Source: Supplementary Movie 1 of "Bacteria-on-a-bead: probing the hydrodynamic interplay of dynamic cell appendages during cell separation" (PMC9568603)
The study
The authors let Caulobacter crescentus attach to polystyrene beads and film dividing (predivisional) cells, to examine the flagellum and pili around the time of cell separation. A cell sticks to the bead by its stalk and holdfast; the flagellated pole is at the free end.

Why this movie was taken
It is part of the basic description of wild-type predivisional cells on a small bead (1 µm diameter), free in PYE medium in a microchamber about 10 µm high, without optical tweezers. Single bright-field view, no fluorescence. The overlaid dots and lines are a track added in analysis; such beads were tracked manually. In the paper's matching figure, blue means forward movement (flagellum pushing, clockwise) and red means backward movement (flagellum pulling, counterclockwise, bead hauled behind). Recordings of this type were made at 10–20 Hz. The printed clock runs from 00:00 to 07:27 sec, read here as seconds and hundredths (about 7.3 s, fitting 150 frames). Scale bar 5 µm.

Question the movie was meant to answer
Does the bead with its attached cell change position over time, and if so, along what path, in which direction and how fast?

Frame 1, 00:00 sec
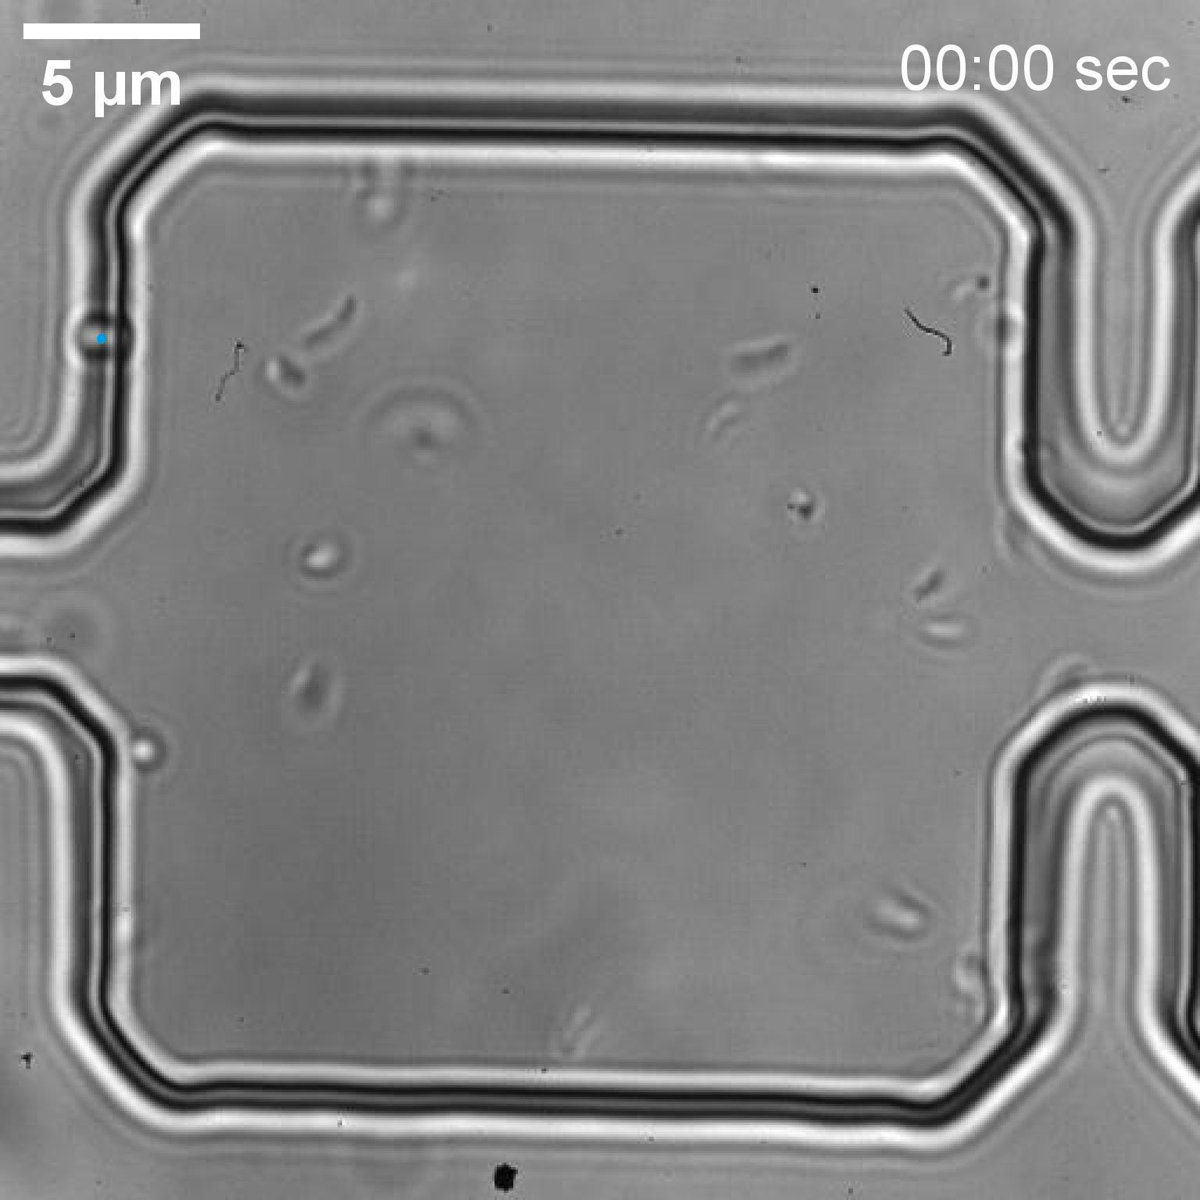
A predivisional Caulobacter cell is two unlike cells about to part. Its old pole carries a stalk tipped with holdfast, an adhesive that here grips a 1 µm bead, while the opposite, future swarmer pole carries a single flagellum and, around separation, pili. The flagellar motor, powered by ion flow across the inner membrane, turns a helical filament: clockwise rotation pushes the cell body forward, and counterclockwise rotation pulls it backward. Normally the holdfast anchors the cell to a surface, so this thrust moves it nowhere. A free bead turns the anchor into cargo, so net travel can reveal whether the flagellum works before division is complete. At this scale viscous drag stops a cell almost at once, so sustained directed travel would need continuing thrust or flow, whereas diffusion alone would give a random walk.

At the start, the tracked bead lies at the chamber's side wall, and wall contrast hides its attached cell, so neither the cell's orientation nor its division stage can be read. The single track point is coded as forward movement, but that is the authors' assignment; one frame shows no motion. Other rod-shaped cells lie at different focal depths in the roughly 10 µm-high chamber, and could later help separate self-propulsion from bulk flow. Nearby walls probably add drag and may steer the bead.

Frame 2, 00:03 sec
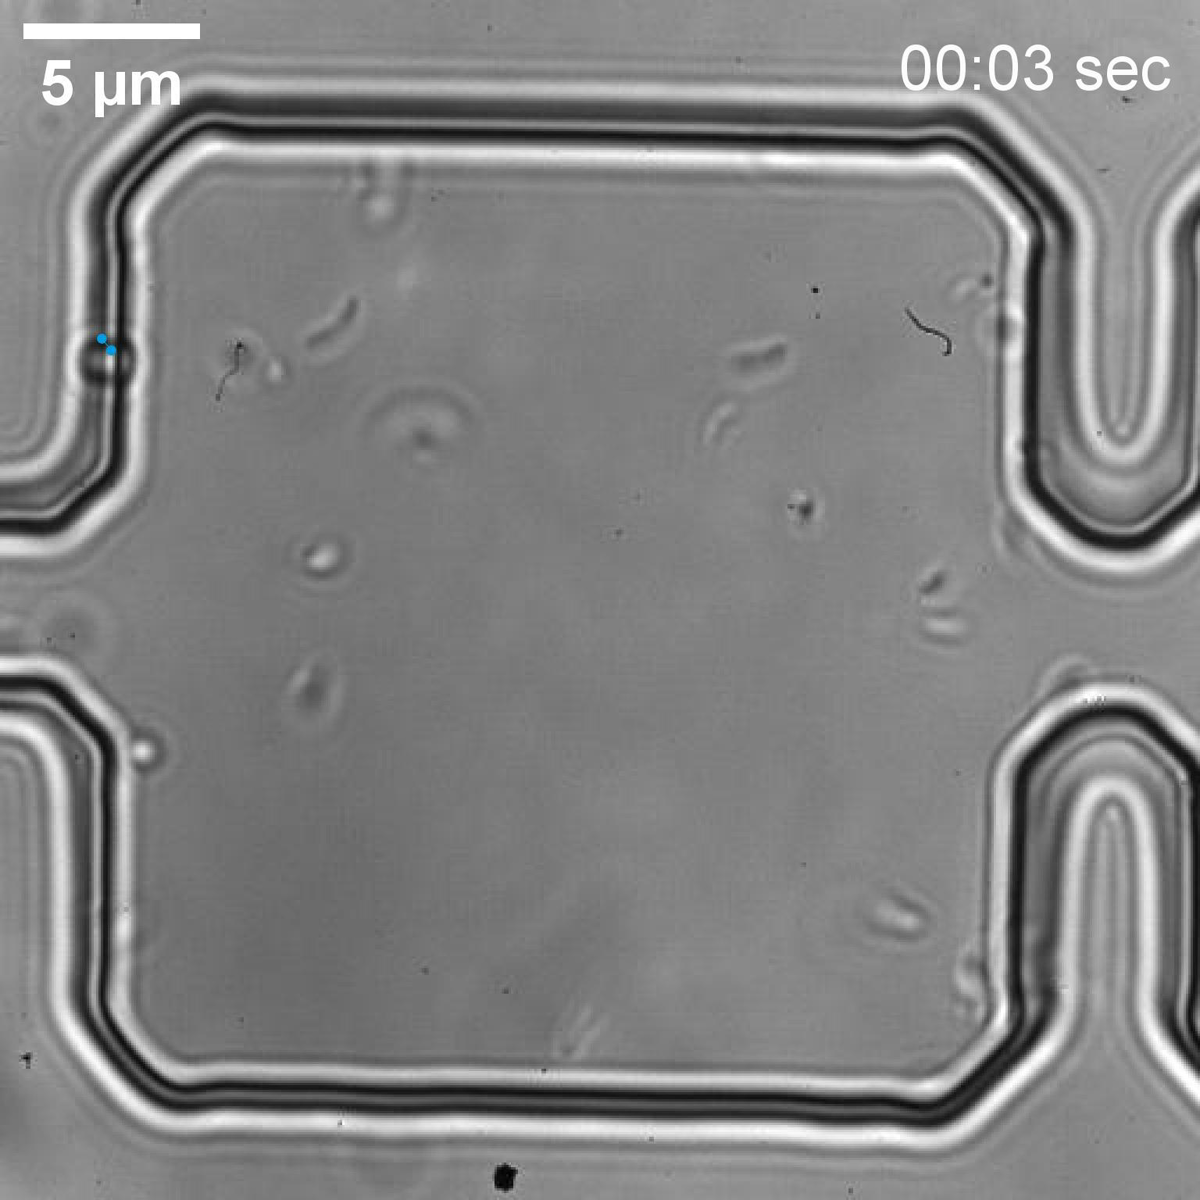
The bead and its cargo cell have started moving along the side wall, toward the chamber's side opening, with a small shift inward. The bead itself moves roughly 0.6 µm; the hand-placed track lags slightly behind it. On the clock reading used here, that took only a few hundredths of a second, or 10–20 µm/s. Diffusion would typically move a free 1 µm bead about 0.2–0.3 µm in that time, and less beside a wall, so flagellar thrust is probable, but a single step cannot prove it.

Most other cells keep their positions, which argues against strong bulk flow, though cells stuck by holdfasts would stay put anyway. One small cell nearby has its darker part switched to the opposite side of its bright end, perhaps pivoting about an attached pole or swimming and tilting through focus. The attached cell remains hidden, so pushing versus pulling still rests on the authors' coding.

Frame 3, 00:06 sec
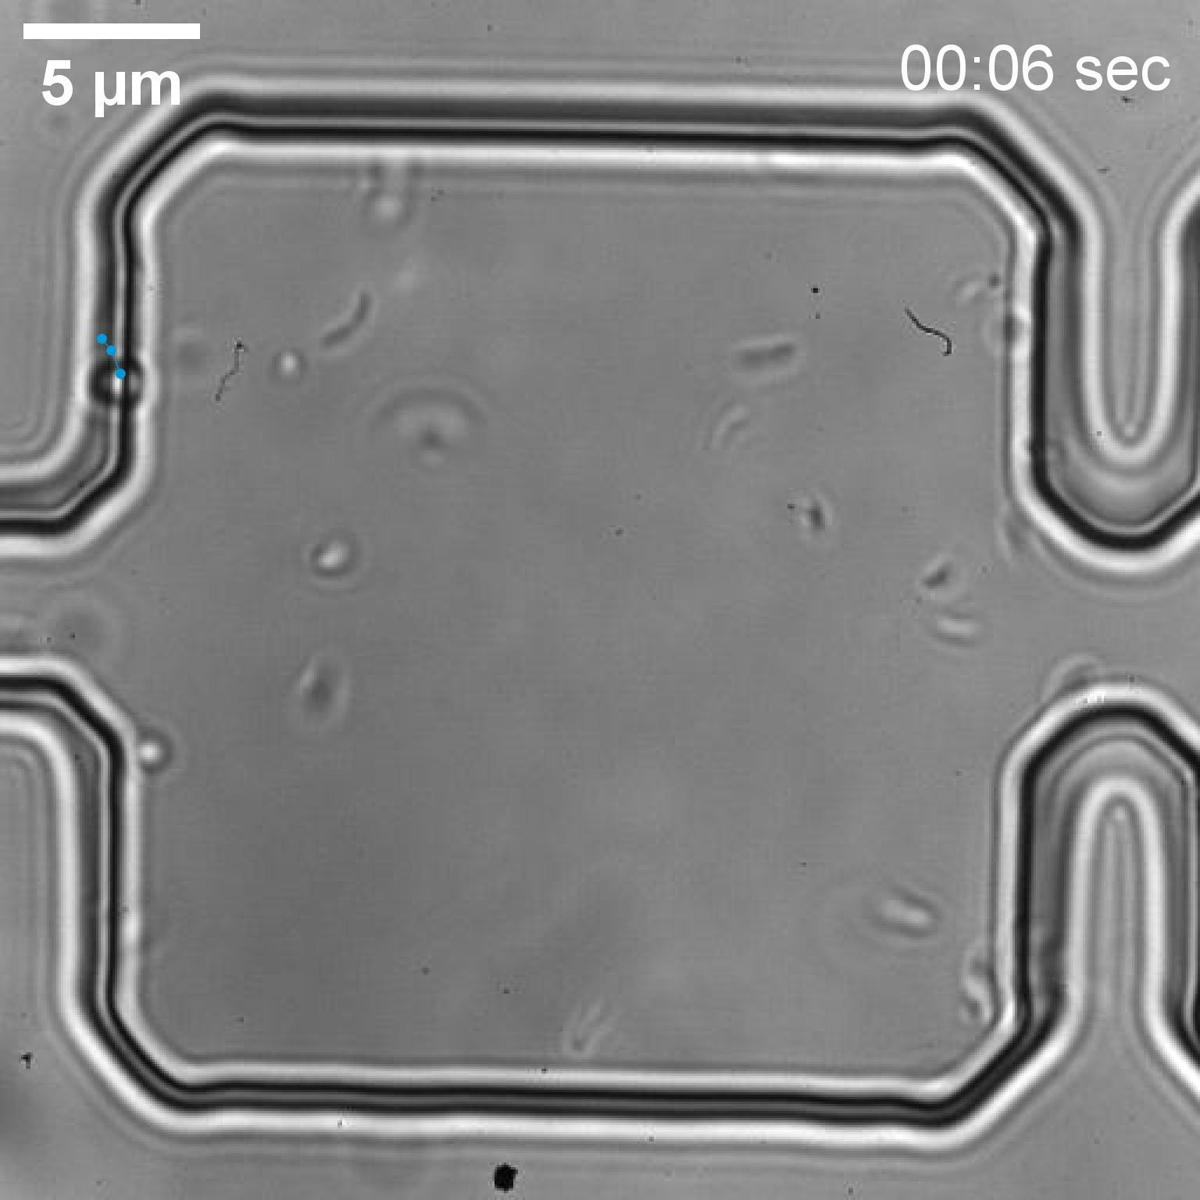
The bead and its attached cell keep travelling along the side wall toward the opening. A second step in nearly the same direction favours continuing flagellar thrust over diffusion, though two steps cannot settle it. The chamber walls and most other cells all shifted sideways together by about 0.2 µm, so the field itself moved. Relative to the wall, the bead advanced about 0.65 µm almost parallel to it.

I should also correct the timing: the printed steps fit sixtieths of a second, so each frame is about 0.05 s (20 Hz) and the bead's speed is roughly 13 µm/s. Most cells held their places relative to the walls, giving no sign of bulk flow.

The small cell I thought had pivoted has lost its dark part, while a faint blur now lies nearer the wall. That part was possibly a separate swimmer passing by. The bead's own cell remains hidden.

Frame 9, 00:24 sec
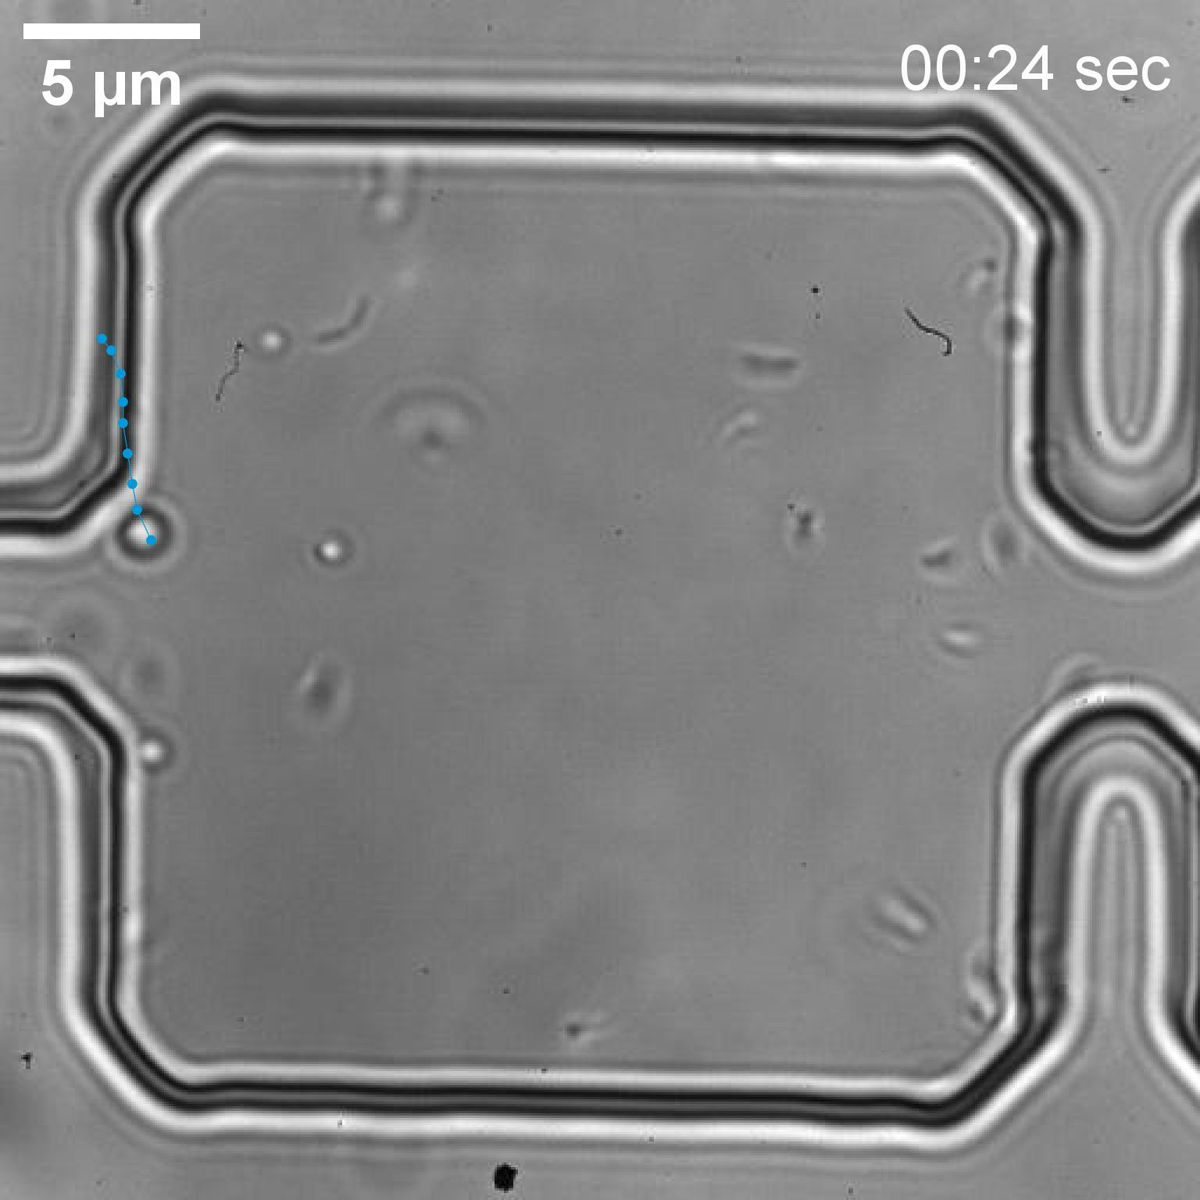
The flagellum is probably sustaining thrust: over six successive steps, about 0.3 s, the bead travels roughly 4.4 µm at about 15 µm/s without stopping or reversing. Diffusion would carry a free bead only about 0.7 µm in that time, so this strengthens the case for propulsion. Most other cells merely wobble or turn in place, giving no sign of bulk flow. The bead follows the side wall, then continues nearly straight past its bevelled corner toward the mouth of the opening, so the wall has not kept hold of it.

Although the bead is now clear of the wall, its cell is still not visible. With the flagellum pushing, the bead should lead and the cell trail, perhaps within the wall's contrast or out of focus; this fits the authors' forward coding but does not confirm it.

A small blurred object appears to pass the bead at about 45 µm/s and draws ahead of it. This is probably a separate swimmer carrying no bead, illustrating how much drag the cargo adds.

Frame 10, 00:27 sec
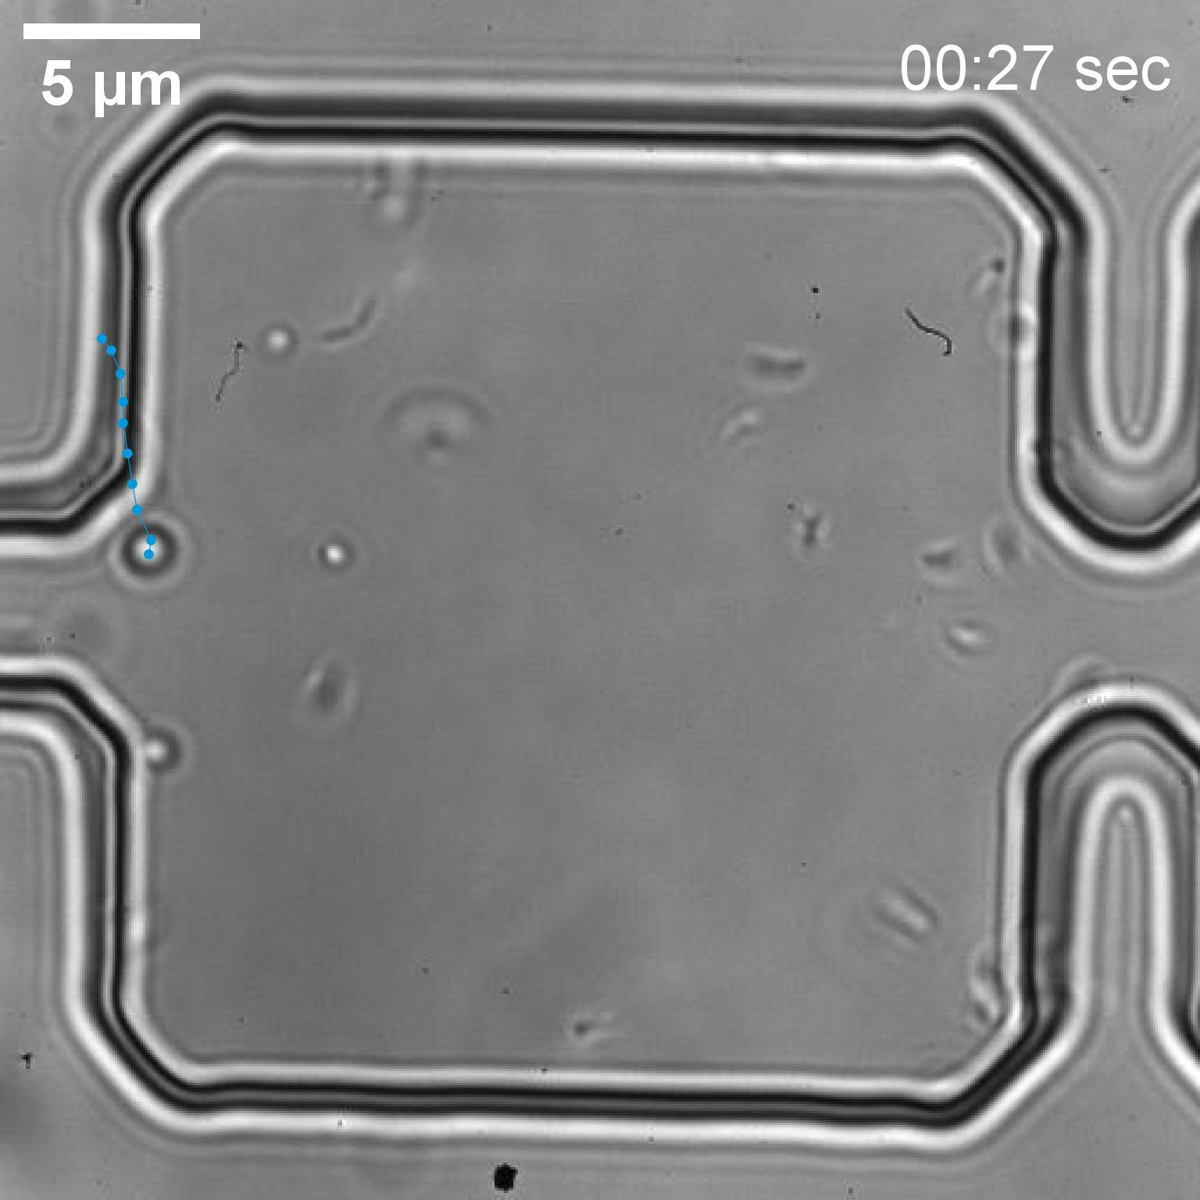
The bead and its attached cell keep heading the same way, out from the wall's corner and across the mouth of the opening. After the sideways shift shared by the walls and the other cells is removed, the bead advances about 0.5 µm in 0.05 s, or roughly 10 µm/s. That is below the earlier 15 µm/s average, but diffusion alone could add or subtract 0.2–0.3 µm per step, so this is not evidence that the motor slowed. The kept direction still fits continuing forward thrust.

No cell is seen trailing the bead yet. The bead has cleared the wall's corner by only about 1 µm, less than the length of a predivisional cell, so a trailing body would still lie within the wall's contrast. Its absence therefore says nothing against forward swimming.

The faint blur that had drawn ahead of the bead is no longer distinguishable. At its last speed it would now be passing the small cell lodged beside the opposite corner, which would mask it, though a change of depth is also possible. The other cells hold their places relative to the walls, so bulk flow remains unlikely.

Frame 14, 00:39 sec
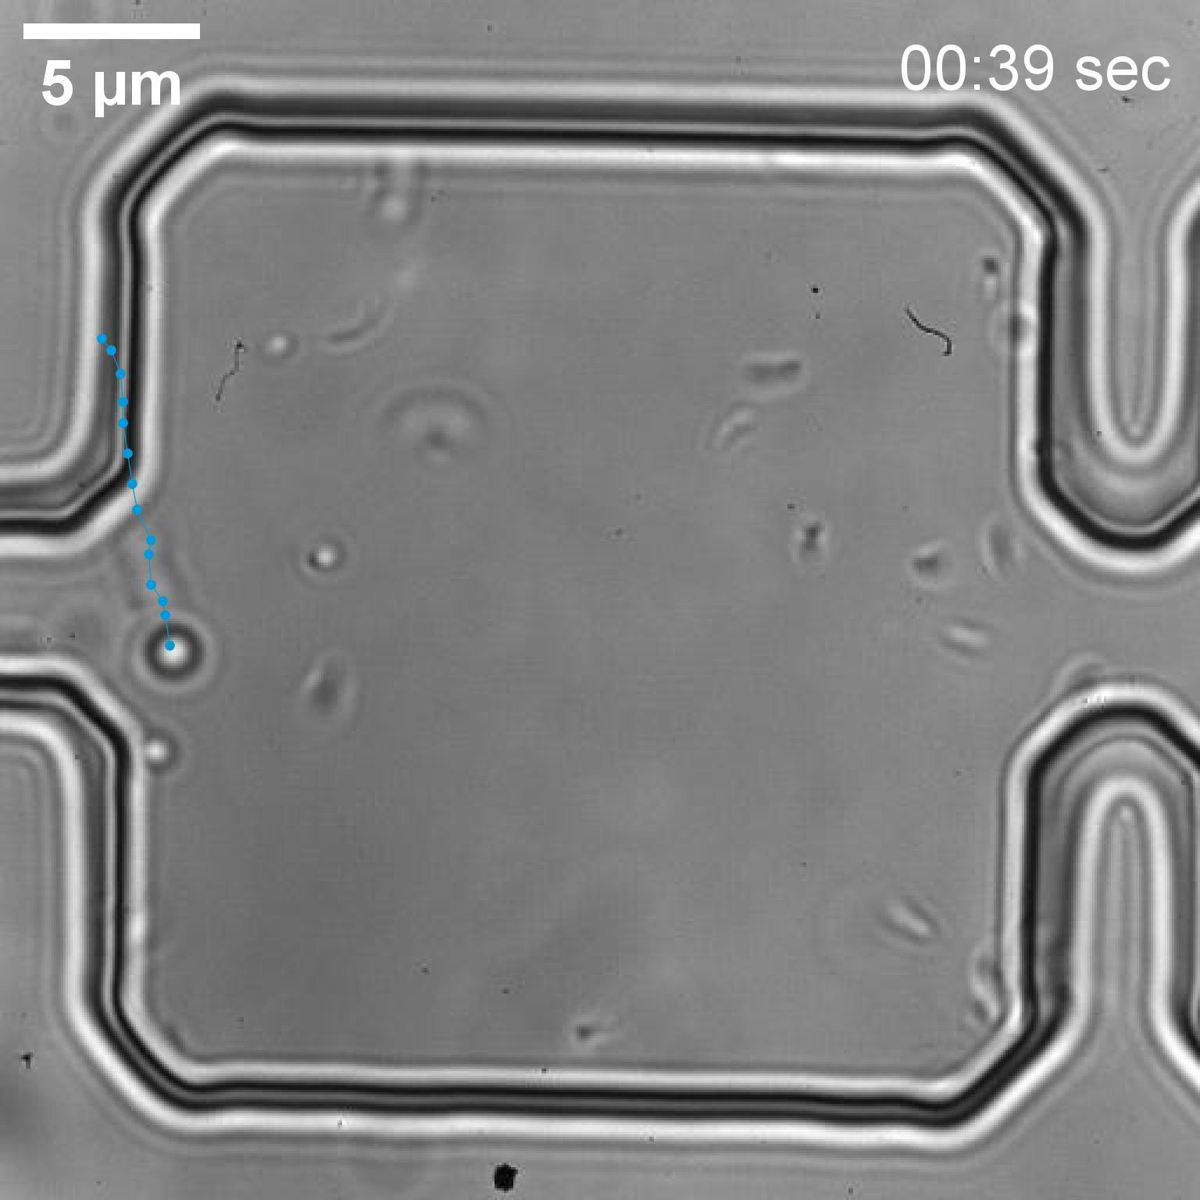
The flagellum is probably still driving the bead at near-constant thrust. Over 0.2 s the bead and its cell cross the mouth of the opening, covering about 2.9 µm at roughly 15 µm/s, with each of four steps 0.7–0.9 µm and no pause or reversal. This matches the earlier average, so the slower previous step was probably noise. The heading bends only slightly, toward the chamber interior, even with no side wall alongside, so wall guidance cannot explain the directed travel.

A faint, elongated pair of edges now trails the bead and advances with it out of the wall's contrast, so it is probably the attached cell. Bead leading and cell behind is what a pushing flagellum would give, so this supports the forward coding, though the filament itself cannot be seen.

The faster swimmer re-emerges beyond the lodged cell: a faint blur briefly appears along the wall ahead, moving at about 40 µm/s. Other cells wobble in place, again giving no sign of bulk flow.

